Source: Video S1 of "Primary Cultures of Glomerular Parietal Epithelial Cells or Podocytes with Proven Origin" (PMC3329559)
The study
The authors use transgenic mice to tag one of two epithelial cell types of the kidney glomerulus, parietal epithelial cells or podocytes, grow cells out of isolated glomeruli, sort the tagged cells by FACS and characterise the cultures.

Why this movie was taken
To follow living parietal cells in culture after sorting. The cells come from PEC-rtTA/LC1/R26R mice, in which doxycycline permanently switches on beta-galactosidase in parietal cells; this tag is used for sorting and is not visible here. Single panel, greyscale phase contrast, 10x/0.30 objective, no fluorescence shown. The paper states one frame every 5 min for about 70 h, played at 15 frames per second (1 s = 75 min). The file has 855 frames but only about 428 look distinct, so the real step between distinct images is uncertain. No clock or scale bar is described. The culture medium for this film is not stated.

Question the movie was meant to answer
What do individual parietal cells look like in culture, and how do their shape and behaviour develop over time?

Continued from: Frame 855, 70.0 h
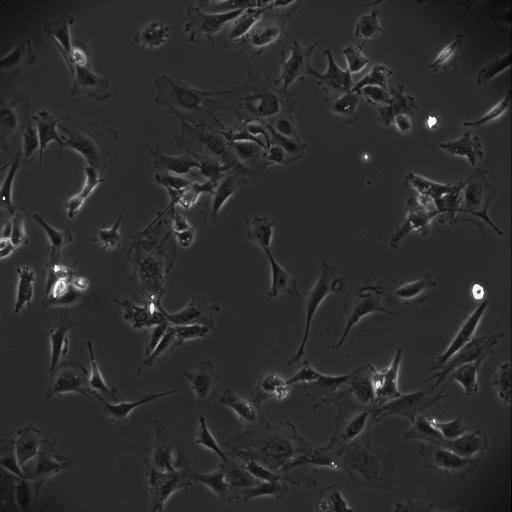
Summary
Sorted parietal cells live without Bowman's capsule, so each must build its own adhesions, and shape reflects the balance of protrusion, contraction and attachment. At 0 h the sparse culture mixes compact, spindle-shaped and broadly spread cells. The first clear division is complete by 1.6 h, and by 8.4 h cells migrate and exchange partners. Up to about 34 h they mostly migrate and regroup, with only occasional divisions: a cell stretched into a long spindle at 23.1 h rounds at 24.6 h and leaves two respreading cells by 26.1 h. Cells cover about 16% of the field throughout this time. From about 36 h divisions become several times more frequent and continue to 70 h, when cells cover about 31%. Dividing cells withdraw their processes, round, split and respread, often within about 1.5 h. Not every bright, rounded body is a mitosis: some cells round and respread as one, one clump forms from at least two cells, and one debris-laden cell stays compact from about 34 h. Density rises through division and perhaps some entry from outside the field, but at 70 h loose clusters, spindles and open gaps remain. Contacts form and break throughout. All durations rest on the stated 70 h.

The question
The movie answers this partly. Individual parietal cells have no single fixed shape: compact, spindle, fan-like and round, flat forms coexist at 0, 34.4 and 70 h, and one cell can pass between several of them. Behaviour is clear: they protrude, migrate, divide repeatedly and touch neighbours reversibly (divisions at 41.3 to 44.4 h and 62.1 h; broken links at 49.2 and 70.0 h). Over time, a long sparse phase gives way to sustained proliferation and a denser field, but the cells do not settle into a sheet or a uniform shape. Migration and proliferation are features of activated parietal cells in glomerular disease [PMC5487848], so this resembles activation more than quiescence. The film cannot show parietal identity, since the tag is invisible, or how far the culture conditions drive this behaviour.

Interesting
First, one cell may have left mitosis without dividing. The cell left of centre stayed rounded or lobed from about 44.6 h, then flattened as apparently one cell by 51.2 h and survived. Slippage or failed cytokinesis could make it polyploid; cells surviving slippage are known to become tetraploid [PMC6274067]. Confidence is low to moderate, because nuclei cannot be counted. Test: film labelled histones and membranes, then measure DNA content.

Second, division seems to switch on at about 36 h. Brief bright roundings are roughly six times as common in the second half as in the first, and covered area rises only then. Recovery from sorting, a medium change or build-up of secreted factors could explain it. Confidence is moderate for the change, low for the cause, since this is one field. Test: count mitoses per cell in replicate fields, with a cell-cycle reporter and recorded medium changes.

Third, migrating cells pick up dead bodies. One body later lay at its carrier's margin (34.4 h), another was swept away on a retracting spindle (23.1 to 23.9 h), and a third vanished where a cell spread (26.1 h). Surface attachment is likelier for the first two, so confidence in engulfment is low. A body-carrying cell later contracted with a neighbour into one bright clump at 50.3 h and reopened by 63.6 h; whether the carried body matters is unknown. Test: feed pH-sensitive labelled apoptotic cells and image confocally, with and without an actin inhibitor.

